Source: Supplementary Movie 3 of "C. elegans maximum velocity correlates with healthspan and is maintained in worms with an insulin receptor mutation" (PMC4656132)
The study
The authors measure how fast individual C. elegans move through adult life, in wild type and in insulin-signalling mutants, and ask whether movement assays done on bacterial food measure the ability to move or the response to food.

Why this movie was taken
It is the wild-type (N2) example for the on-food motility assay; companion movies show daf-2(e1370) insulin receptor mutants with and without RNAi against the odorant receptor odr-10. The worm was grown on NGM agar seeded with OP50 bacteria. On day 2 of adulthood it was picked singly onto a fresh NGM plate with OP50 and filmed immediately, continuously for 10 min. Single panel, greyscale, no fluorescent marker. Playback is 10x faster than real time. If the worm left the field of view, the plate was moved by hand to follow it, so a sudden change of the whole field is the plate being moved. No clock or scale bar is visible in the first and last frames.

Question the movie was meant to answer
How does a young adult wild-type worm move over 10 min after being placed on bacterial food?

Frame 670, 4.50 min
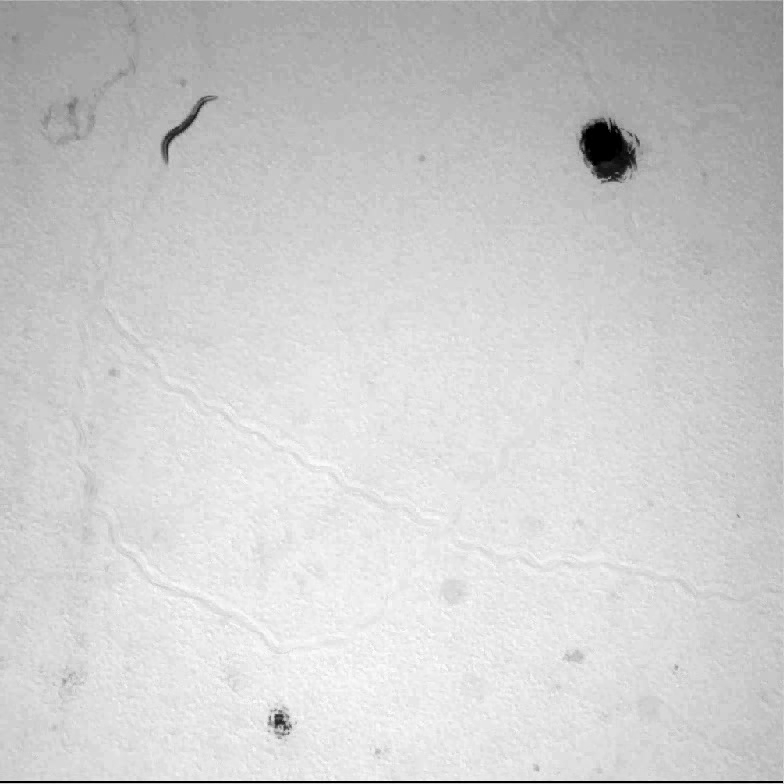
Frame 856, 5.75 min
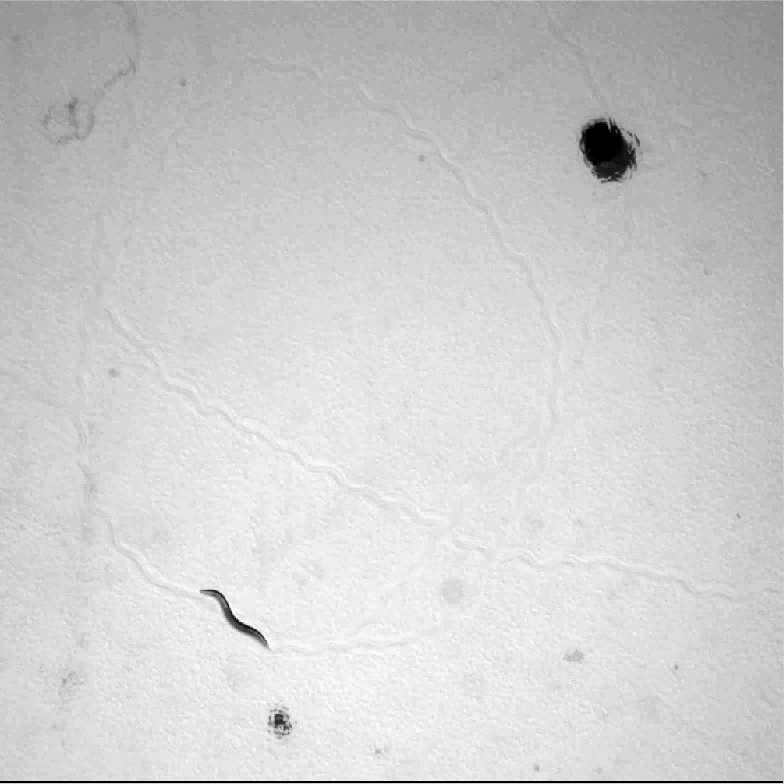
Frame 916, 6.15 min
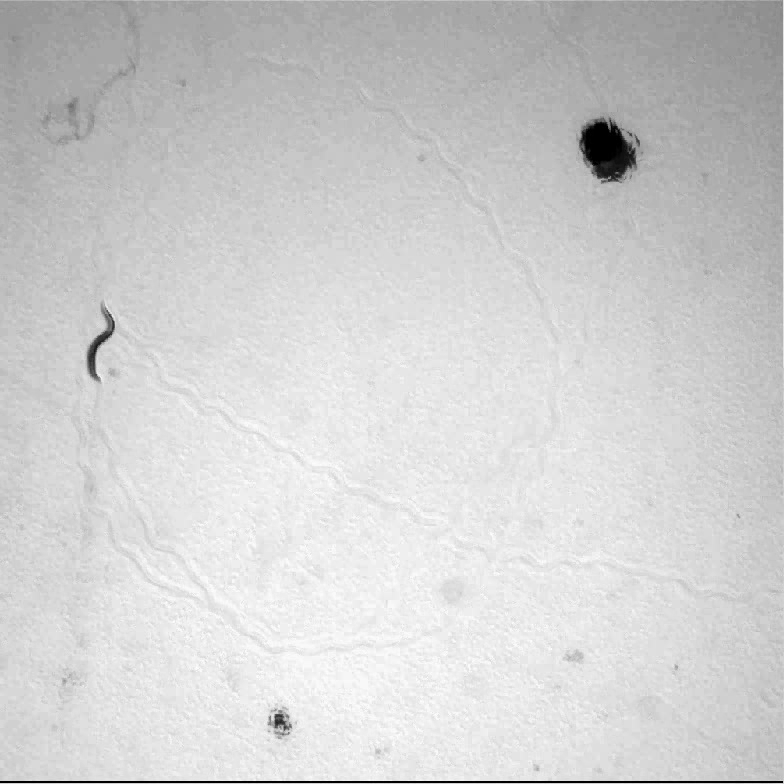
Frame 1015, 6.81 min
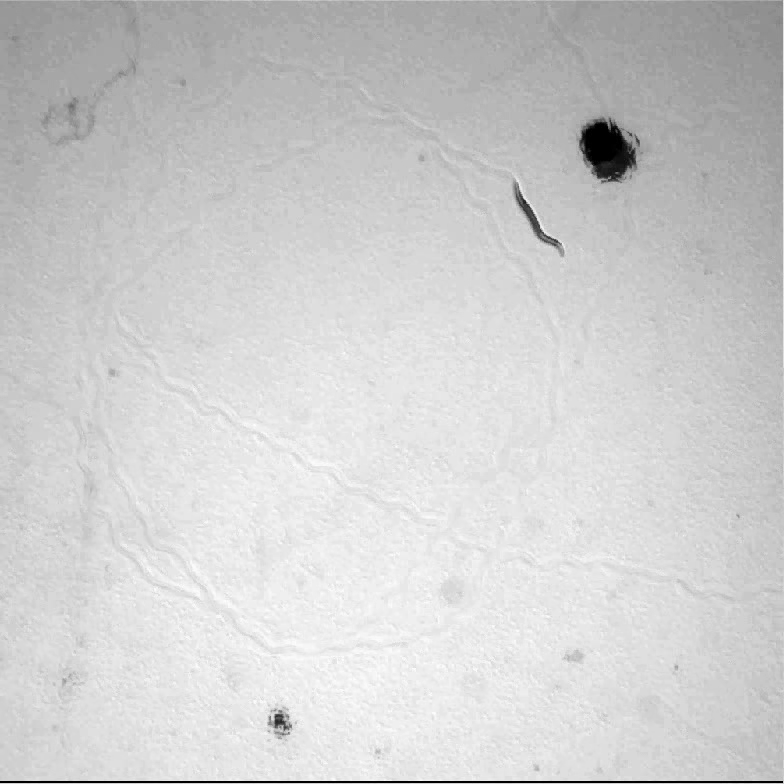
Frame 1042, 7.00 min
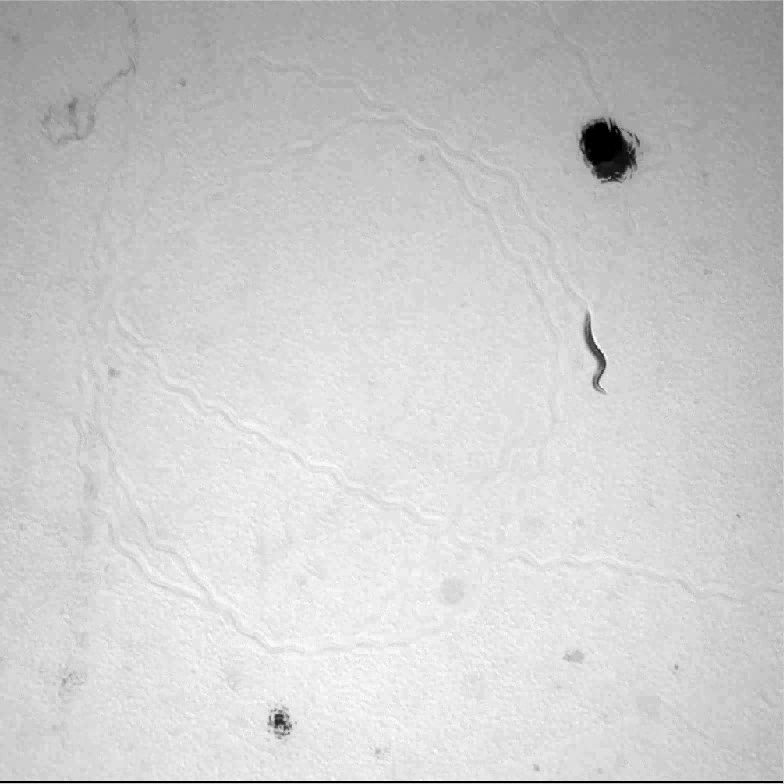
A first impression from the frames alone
Speed dips recur about every 0.8 min (roughly 48 s), close to a defecation-cycle rhythm. The notes record slow phases near 3.7, 4.57, 5.33, 6.1, 6.94, 7.76, about 8.6 and about 9.35 min. Each was logged separately and read as a random fluctuation in drive, yet the gaps are all about 0.75-0.87 min. Established knowledge: a feeding adult runs the defecation motor programme about every 45-60 s, timed by calcium waves in the intestine, and recurring patterns of directed locomotion have been reported to be coupled to it. Inference: an intestinal clock may be gating this worm's pauses and the steering that accompanies them. That would also suggest the worm is ingesting food although it never dwells, which the notes could not establish. Cautions: the dips differ in depth, some times are approximate, an extra dip near 8.07 min is off schedule, the reversal and near-stop at 1.5-1.8 min fit poorly, and the list was picked after the fact.

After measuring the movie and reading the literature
Worm slows each time its gut clock fires
One young worm crawling on bacteria usually slows for a few seconds about every 46 seconds (7 of 8 times), just as the rear of its body shortens and thickens, which is the known sign of the defecation cycle and is already reported to be coupled to movement.

A feeding C. elegans empties its gut on a clock: an intestinal calcium wave triggers a posterior contraction, then an anterior contraction and expulsion, about once a minute (established; PMC4657007). The first reader suspected that this worm's slow phases follow that clock. In one worm, between about 3.5 and 9.6 min, they do.

The limits come first. The causal tests, gut calcium imaging and rhythm mutants, cannot be run on this movie. Outside the fitted window the schedule is clearly met at only 1 of 5 predicted times, one strong shortening at 1.75 min is off schedule, and the 1.5 min reversal has no measured shortening. Turning is no larger at the events than elsewhere (p=0.27), so the reader's steering claim is unsupported.

What is seen: after registering the plate, speed has a 46.5 s period, and body length, measured independently, has the same period and phase. Eight shortenings of about 5% come 43.5-48.4 s apart. Detected without the schedule, the seven strongest shortenings in the window are all on it; looser cuts add two to four strays. Seven of the eight fall in the slowest quarter of speeds; 6.13 min does not. Six of seven deep speed dips in the window lie within 5 s of a shortening; 3.63 min does not. In 8 of 8 events the rear third widens and darkens while the front half does not widen. That is where the posterior contraction should be. My own earlier labels had swapped head and tail; a check exposed the error and a check corrected it.

That these are posterior contractions is an inference, but a strong one. That the intestine commands the slowing is untested: contracted rear muscle could simply stall the wave. Expulsion and ingestion were not seen.

Neither companion movie gives a convincing rhythm (0 of 2), but both are daf-2 animals, one badly segmented and one nearly stationary, so they neither repeat nor refute it.

The source paper does not mention defecation, and Fig. 3 and Supplementary Fig. 10 use one-minute bins that hide a 46 s cycle. The coupling itself is published. Nagy et al. found locomotion locked to the cycle on food, with forward motion suppressed between contractions. A 2025 study aligned speed to minimum body length and saw reversals in about 20% of control cycles, so 0 of 8 reversals here is unremarkable. The finding is real in one worm and already known; its small practical use is that about 4% of this worm's on-food distance is lost to the cycle (inference).

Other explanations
1) Random dips picked after the fact: against, three other traces give the same period, and 7 of 7 strongest shortenings in the window are on schedule. For: 1.75 min and the weaker off-schedule shortenings; only 1 of 5 outside the window. About 2%.
2) Posture artefact: against, length is weakly correlated with curvature (r=-0.18) and speed (r=0.12), mean curvature is unchanged at events, and the widening is rear-only in 8 of 8. About 1%.
3) Frame edges, plate moves or clump contact: they do give false shortenings (7.42, 8.95, 3.04 min), which were excluded. About 1%.
4) Lap time of the worm's loops or trail crossings: not tested directly; would not thicken the rear. About 1%.
5) Mechanical stall by the contracted rear muscle, rather than a command to locomotion: compatible with all the data, not excluded. Head and tail both slow to about a third to a half of their usual advance at the event, which does not separate the two.

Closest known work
PMC4657007 (Nagy et al. 2015, opened) is nearest. Same: wild type with OP50, DMP detected from body-length troughs, locomotion locked to it, forward motion suppressed between contractions and raised after expulsion; altered intestinal calcium alters the pattern. Differs: mostly L4 in sealed chambers, 50-60 s period, fractions of forward/backward time; backward motion in about half of cycles. Here a day-2 adult crawls on a lawn and no reversal was sampled in 8 of 8 events.
PMC12507281 (2025, passages opened): untreated wild type, about 45 s, speed aligned to minimum body length, reversals after about 20% of cycles; at that rate 0 of 8 has about a 17% chance.
PMC7347390 (passages opened): velocity averaged around DMP events in 30 animals; the figure itself was not seen.
PMC7252377 (abstract only): DMP linked to changes in forward and reverse locomotion.
Left as new: nothing beyond one more worm in this assay.

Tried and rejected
Steering excess at events: none. Schedule outside the window: clearly met at 1 of 5. Both daf-2 movies: no convincing rhythm. Frame-difference motion in the stationary daf-2 worm: broad maximum near 70 s, not 47 s. My earlier reading that the front of the body darkens (gut content pushed forward) was wrong: head and tail were swapped in those labels, and the change is in the rear. Head/tail advance by region did not separate a mechanical stall from a command. A simple skeleton length was noisier and was replaced by a spline midline.

